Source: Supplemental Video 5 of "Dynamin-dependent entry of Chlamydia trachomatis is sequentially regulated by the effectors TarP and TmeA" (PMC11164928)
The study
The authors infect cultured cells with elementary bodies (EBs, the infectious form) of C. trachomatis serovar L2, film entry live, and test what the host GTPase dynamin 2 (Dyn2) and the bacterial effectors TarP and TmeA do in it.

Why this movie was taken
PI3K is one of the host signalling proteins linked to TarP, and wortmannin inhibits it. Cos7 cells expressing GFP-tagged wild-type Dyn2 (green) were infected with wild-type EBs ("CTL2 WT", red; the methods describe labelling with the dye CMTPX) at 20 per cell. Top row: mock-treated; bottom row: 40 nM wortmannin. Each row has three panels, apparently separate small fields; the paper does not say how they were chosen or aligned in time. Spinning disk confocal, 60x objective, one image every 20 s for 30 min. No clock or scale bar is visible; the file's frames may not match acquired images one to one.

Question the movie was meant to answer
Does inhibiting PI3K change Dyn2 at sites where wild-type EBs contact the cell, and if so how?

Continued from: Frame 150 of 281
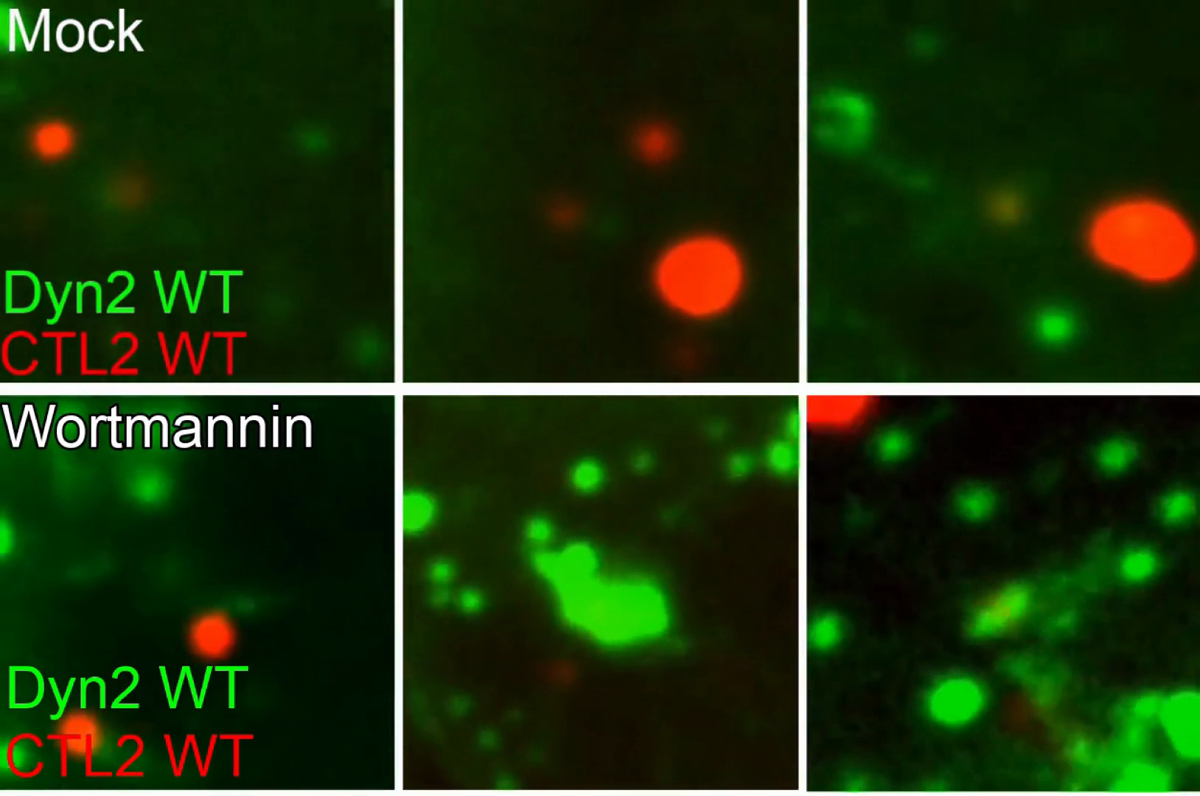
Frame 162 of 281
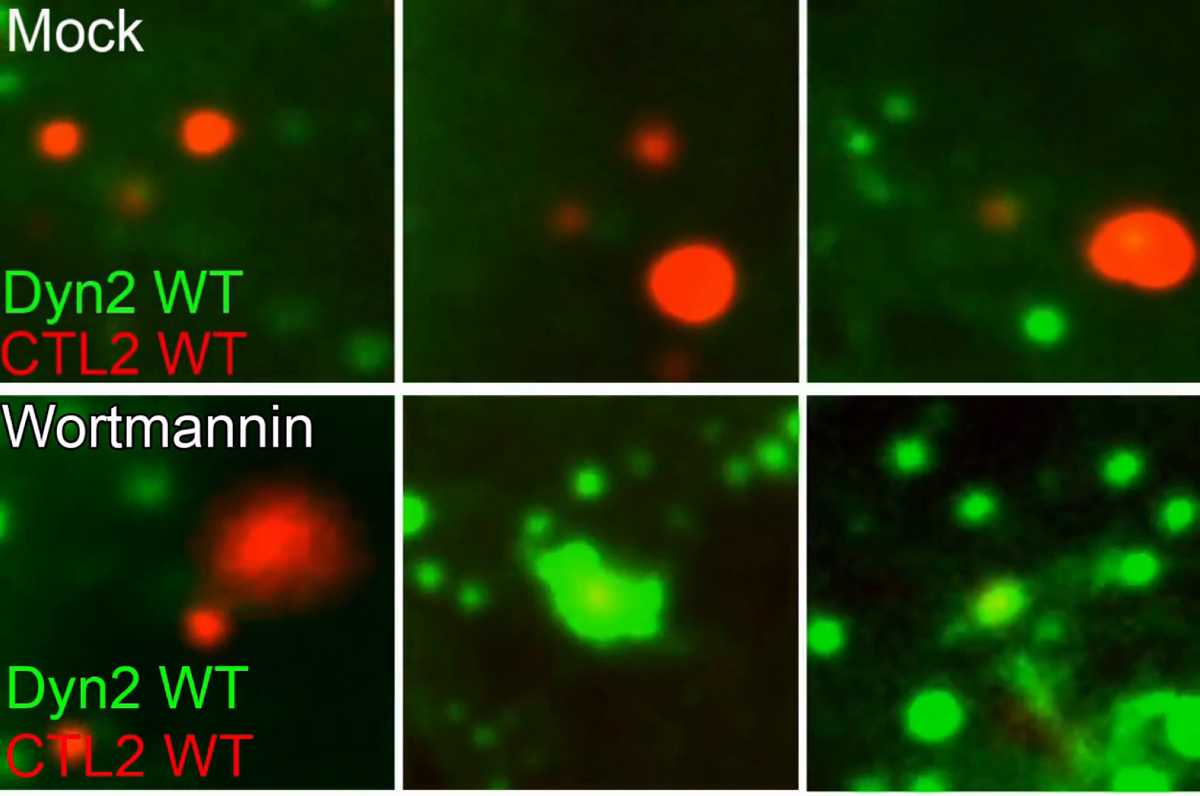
With PI3K inhibited, the host cells still surround both responding EBs with Dyn2, about six and ten minutes after onset if the file spans 30 minutes evenly. In the middle wortmannin field, EB signal re-emerges inside the Dyn2 mass from about frame 154, so the EB had been masked or out of focus rather than lost. The mass becomes somewhat more compact but does not disperse, as if Dyn2-bound membrane persists around an EB whose uptake is unresolved.

In the third, the elongated patch gathers into a compact spot overlapping the EB by frame 156. Dyn2 and EB brighten together, so refocusing may contribute, but the rounder shape suggests reorganisation or renewed loading rather than steady release.

The mock EBs that shed Dyn2 stay dim with only traces of it. The third mock cell also breaks its Dyn2 ring into small puncta, consistent with membrane remodelling or fission. The EBs in the first wortmannin field remain bare, while large labelled bodies drift through that field and the first mock field.

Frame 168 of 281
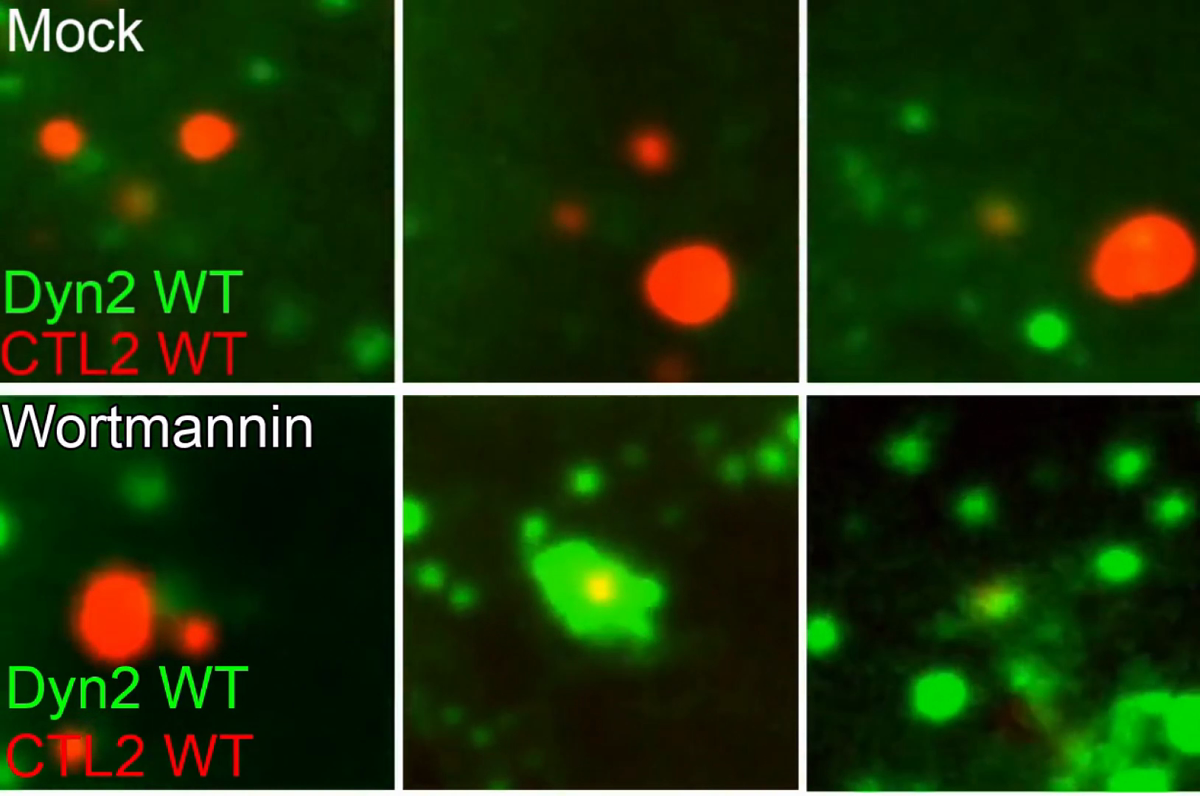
With PI3K inhibited, the two EBs that recruited Dyn2 now part ways: one stays enclosed while the other loses Dyn2 again. In the middle wortmannin field, the EB sharpens inside a Dyn2 mass that trims its lobes only slightly, about six and a half minutes after onset if the file spans 30 minutes evenly. The EB has probably shifted into focus within Dyn2-bound membrane, so its uptake remains unresolved.

In the third, the compact spot fades over two image updates to a weak, ragged patch, still with EB signal. Some neighbouring puncta soften, so focus contributes, but the larger clusters stay bright, favouring partial Dyn2 release. The earlier compaction was therefore short-lived, and release here looks halting rather than blocked.

In the first wortmannin field, faint Dyn2 appears beside the long-bare EB as a large labelled body arrives; a similar haze appears near a bare mock EB. Both are too new to call recruitment.

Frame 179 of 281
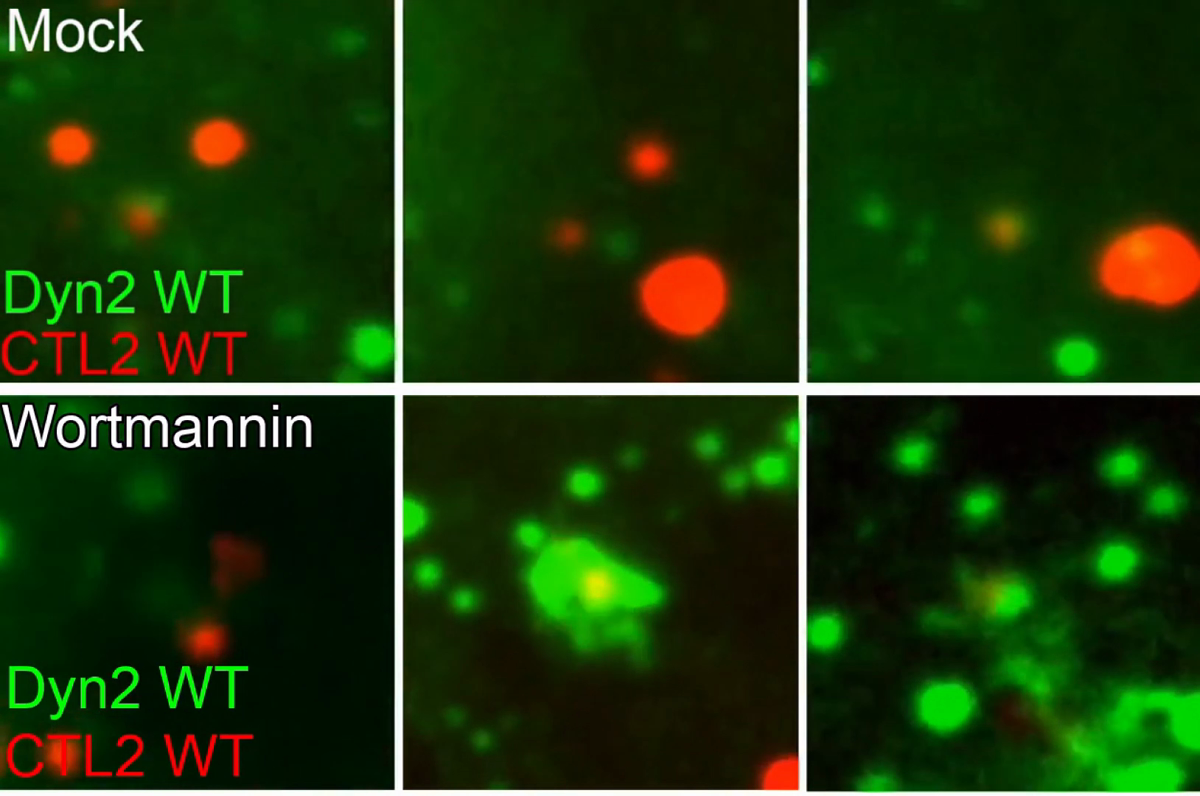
With PI3K inhibited, the host cell spreads the Dyn2 around its largest EB patch rather than releasing it, nearly eight minutes after onset if the file spans 30 minutes evenly. In the middle wortmannin field, a dim, lacy fringe extends beyond one side of the mass while the brightest core shrinks by about a fifth. The total Dyn2 signal there does not fall and neighbouring puncta remain sharp, so Dyn2-bearing membrane is probably being redistributed outward, with tubules or vesicles forming at the edge. The EB's uptake is still unresolved.

In the third, the ragged patch weakens further, then a compact Dyn2 spot forms beside the dim EB by frame 179. This could be renewed assembly or an arriving vesicle.

In the first, the faint Dyn2 beside the bare EB sharpens briefly and fades together with a separate punctum, so focus may explain much of it; lasting recruitment is not supported. The large body leaves.

The mock EBs keep only weak Dyn2. It brightens slightly at the third field's EB and as a faint cap on the first field's dim EB, but the EB signals and a distant punctum brighten as well, so shared focus probably contributes. Two small Dyn2 foci also appear on the third field's large labelled body.

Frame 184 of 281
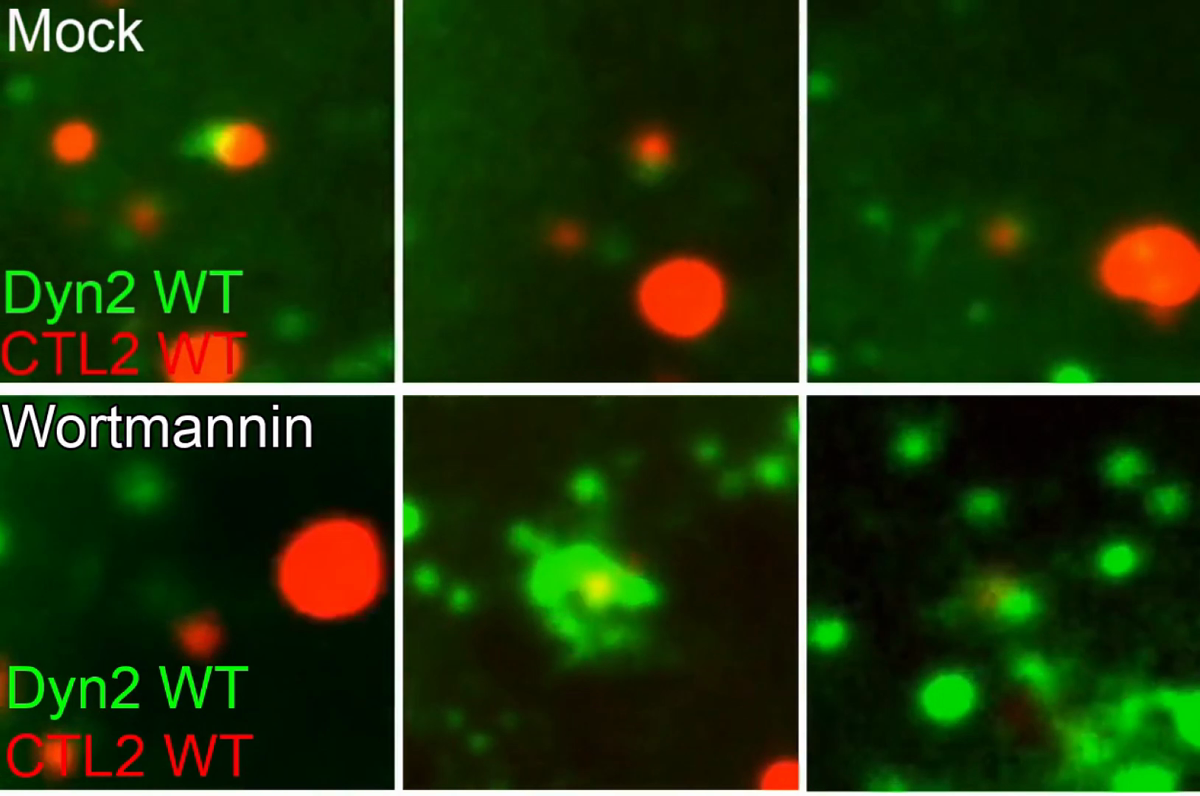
A mock-treated cell now starts another Dyn2 response. In the first mock field, the brighter EB farther from the field's edge, bare until about frame 181, gains a trace of Dyn2 on one side. By frame 184 this is a bright cap with a tapering tail, built in well under half a minute if the file spans 30 minutes evenly. The EB shifts slightly away from the tail, so local actin assembly or membrane deformation may be pushing it. The equally bright EB beside it stays bare, again pointing to a trigger at individual EBs. The faint cap on the older, dim EB fades, so it was not a lasting second recruitment. A weak Dyn2 spot has just appeared beside the upper EB in the middle mock field, too new to judge.

With PI3K inhibited, Dyn2 still encloses the middle field's EB, but its edge breaks into lobes, one reaching toward a neighbouring punctum: remodelling more than clear release. The third field's Dyn2 spot persists beside its EB, and the first field's EB remains bare.

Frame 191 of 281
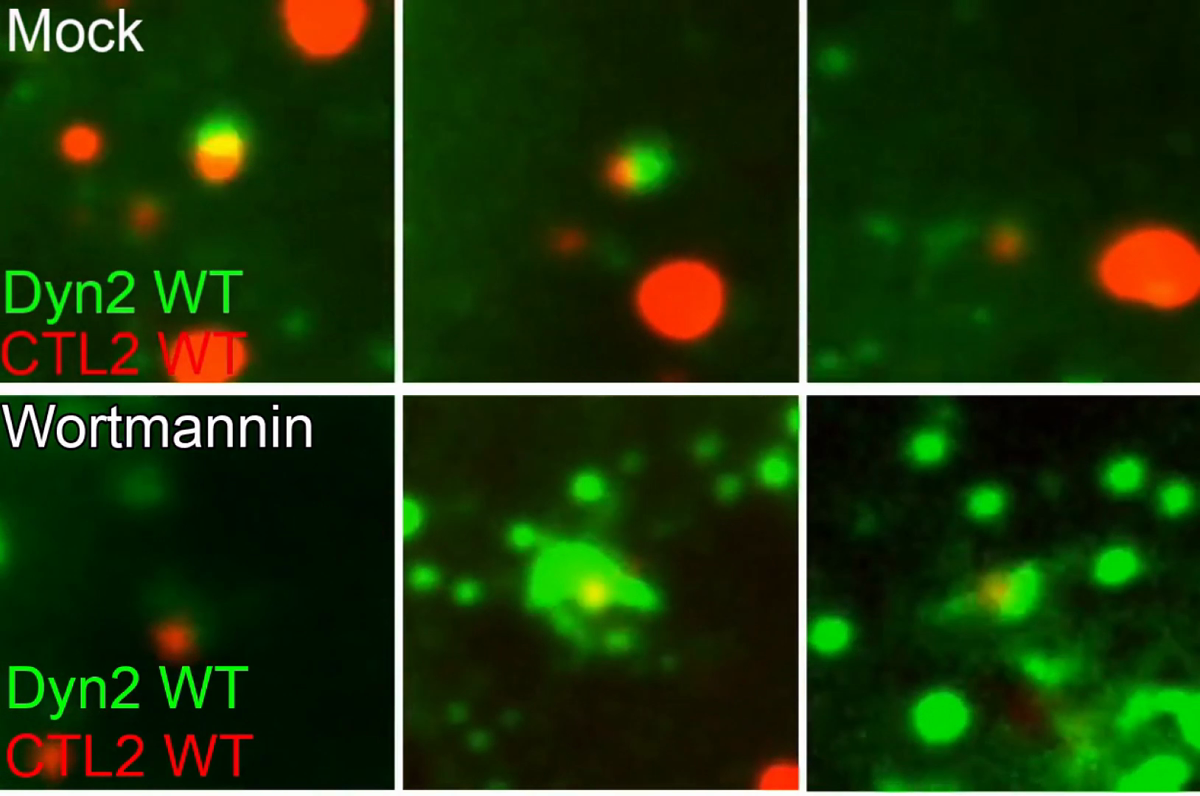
Mock-treated cells are now loading Dyn2 at two EBs, so recruitment remains quick and local when PI3K is active. In the first mock field, the tapering cap becomes a bright patch overlapping the whole EB by frame 189, then sits mainly on another side by frame 191. The EB moves back toward where the tail lay, which weakens my idea that it was being pushed away; the membrane may be drawing it in, or the EB may be turning within a Dyn2-bearing cup. In the middle mock field, the faint spot becomes a one-sided patch rivalling the EB in size, confirming recruitment. Neither has released yet.

With PI3K inhibited, the middle field's EB stays within its Dyn2 mass about nine minutes after onset, if the file spans 30 minutes evenly. Its fringe thins while the core persists, so loss is only partial. In the third, the spot spreads into a crescent beside the EB; neighbouring puncta brighten too, so focus contributes, but the new shape favours renewed assembly. The first field's EB remains bare.

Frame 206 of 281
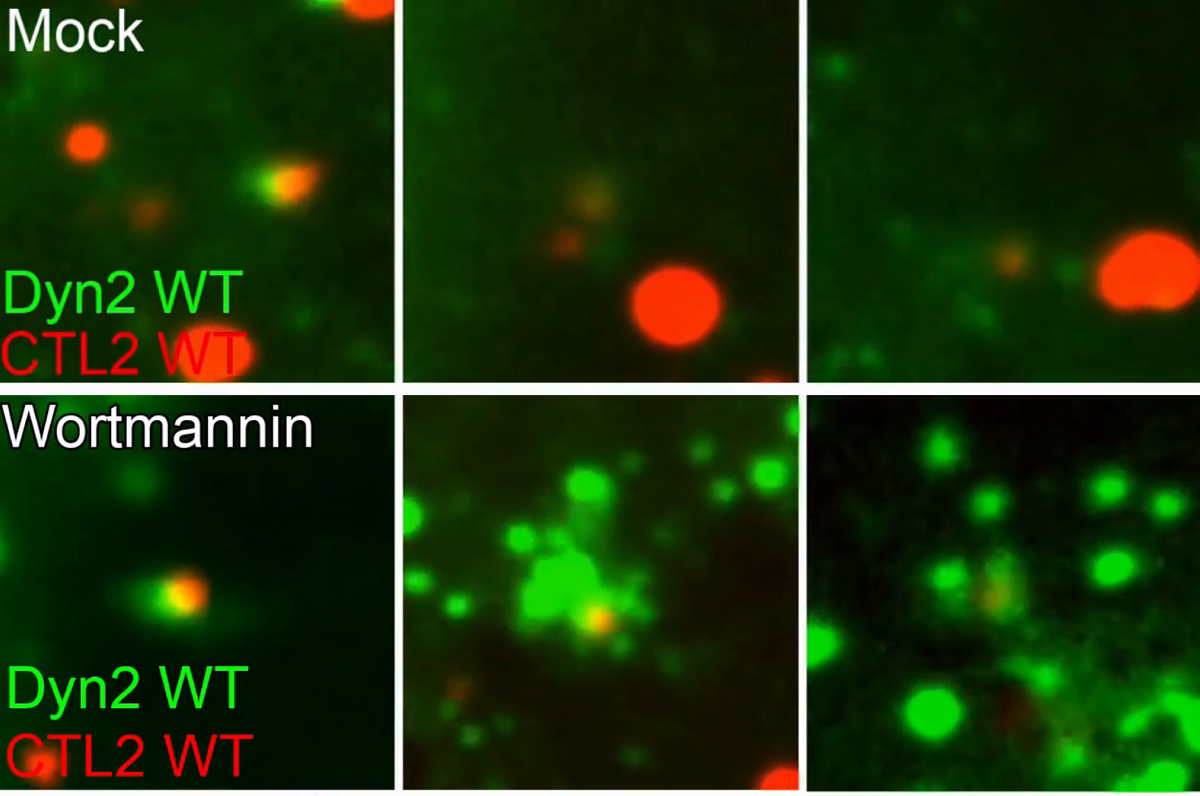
Mock-treated cells release Dyn2 again while a wortmannin-treated cell begins a response at its long-bare EB. In the middle mock field, the patch peaks near frame 196 and is almost gone by frame 203, about two minutes after onset if the file spans 30 minutes evenly. The EB dims much more than the other mock EBs, so inward movement is possible. In the first, the EB travels more than its own width, trailing Dyn2 that shrinks to a small cap. This revives the pushing idea I had weakened: actin behind the EB may drive it, though release is incomplete after about two and a half minutes.

With PI3K inhibited, the first field's EB shifts by about its own width while weak Dyn2 rises on it from about frame 193 and becomes a clear one-sided patch by about frame 201; a neighbouring Dyn2 patch barely changes, favouring true recruitment. Build-up there takes over a minute, slower than the sudden caps in the mock row. In the middle field, the EB moves to the margin of a lobed Dyn2 mass that persists over ten minutes after onset. The third field's crescent breaks up, leaving weak Dyn2 on the EB and a spot beside it.

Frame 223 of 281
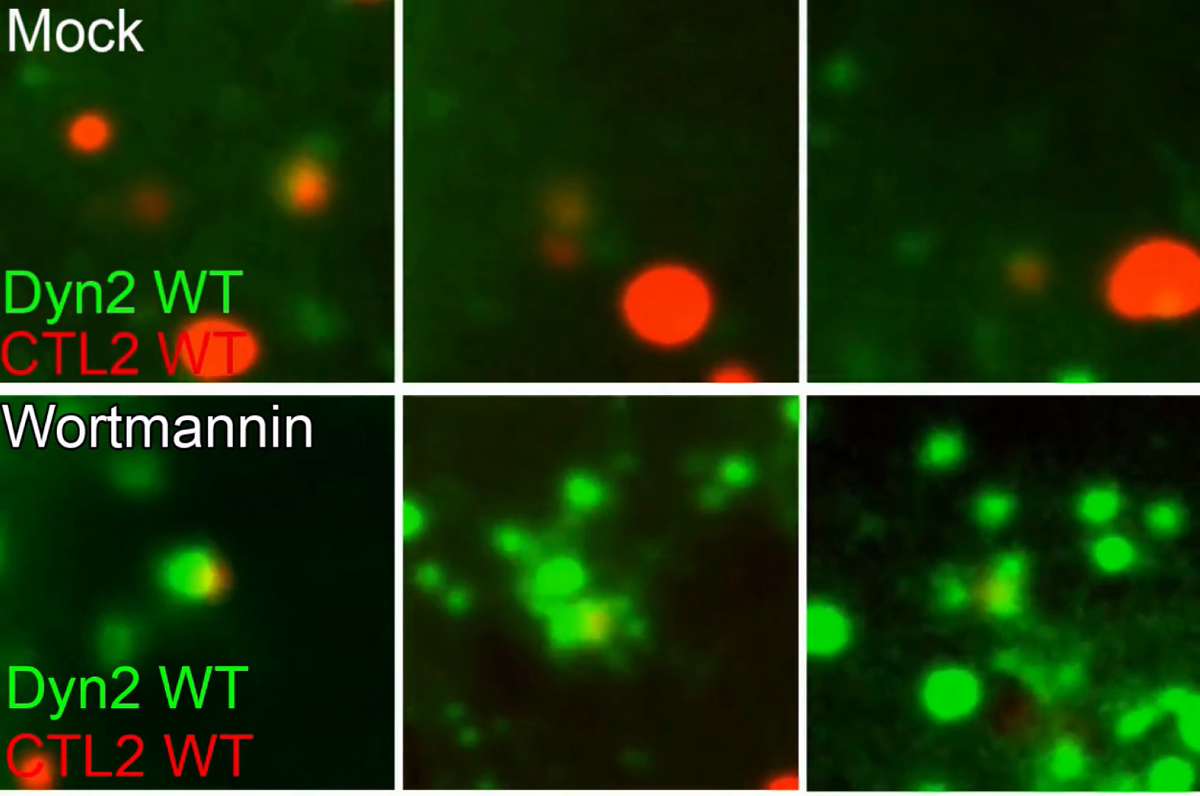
The last responding mock EB sheds most of its Dyn2 but not all, while PI3K-inhibited cells keep Dyn2 at all three of theirs. In the first mock field, the cap shrinks to a faint halo by about frame 215, roughly three and a half minutes after onset if the file spans 30 minutes evenly, holding about a quarter of its peak signal above the bare neighbour. This is the slowest mock release so far at a single EB, so timing varies even without the drug. The bright neighbouring EB remains bare.

In the first wortmannin field, Dyn2 at the EB falls by about a quarter around frames 211 to 217 as a separate punctum resolves beside it, perhaps a budded vesicle or a passing one. Dyn2 then builds into a patch larger than the dimming EB by frame 223. Because Dyn2 never cleared between, this may be one uneven response rather than two loading cycles.

In the middle field, the mass contracts into two main lobes, one over the EB, more than twelve minutes after onset: partial loss, still no clearance. The EB's disappearance around frames 220 to 222 is only a missing image of the EB channel in that field. Dyn2 in the third fluctuates partly with neighbouring puncta, so only its persistence is secure.

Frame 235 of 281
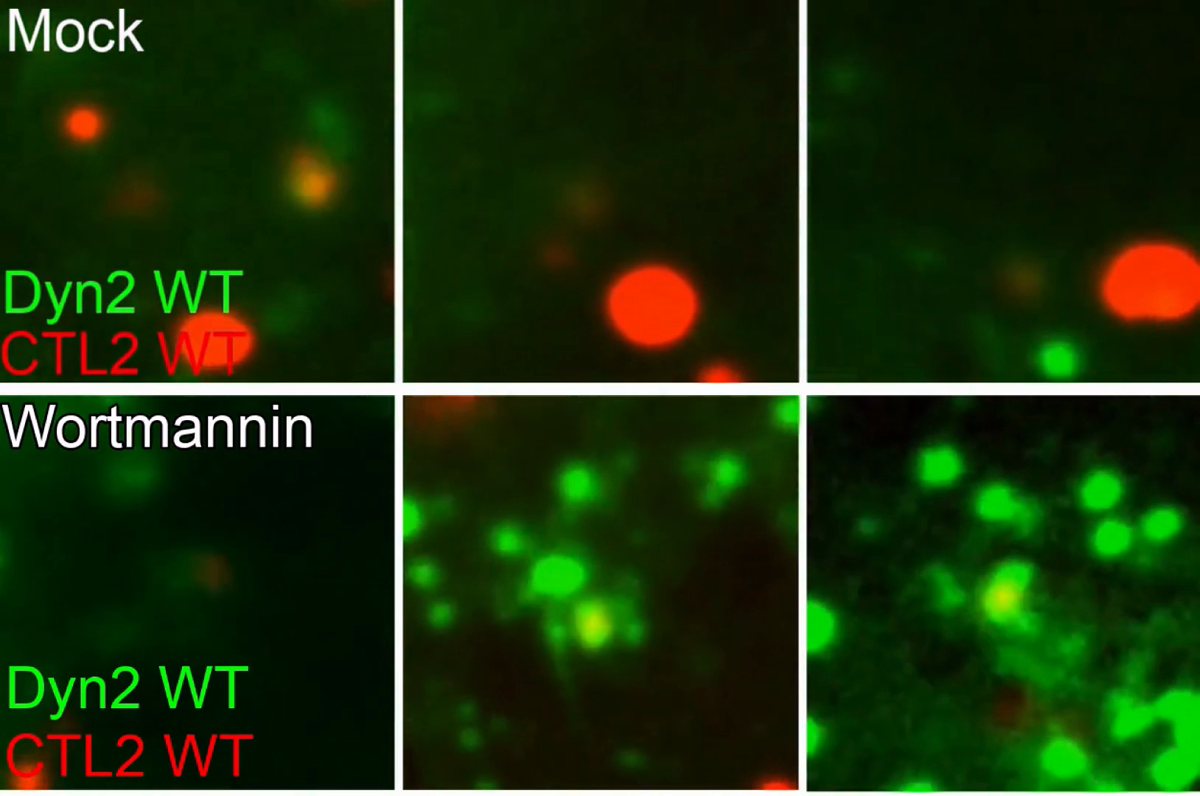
A PI3K-inhibited cell now sheds nearly all its Dyn2 from one EB, so wortmannin does not abolish release. In the first wortmannin field, the patch stays bright until about frame 229, then collapses to almost nothing by frame 235, about four and a half minutes after onset if the file spans 30 minutes evenly. A neighbouring Dyn2 patch dims only modestly, favouring real loss over defocus, and the EB fades too, so inward movement is possible.

The other two wortmannin EBs still hold Dyn2, about 14 and 17 minutes after onset. In the middle field, the mass separates further, leaving a compact core on the EB with thin strands trailing from it, perhaps membrane tubules. In the third, Dyn2 and EB overlap more tightly, while a large EB-free cluster vanishes between frames 229 and 231, through disassembly or departure from focus. Prolonged retention therefore varies between sites.

Dyn2 also returns to a mock EB: in the first field it rises from the faint halo to well over half its earlier peak at frame 226, then falls again unevenly. A dim second EB signal separates from that EB at the same time, so this site may hold two EBs, one perhaps responding later than the other.

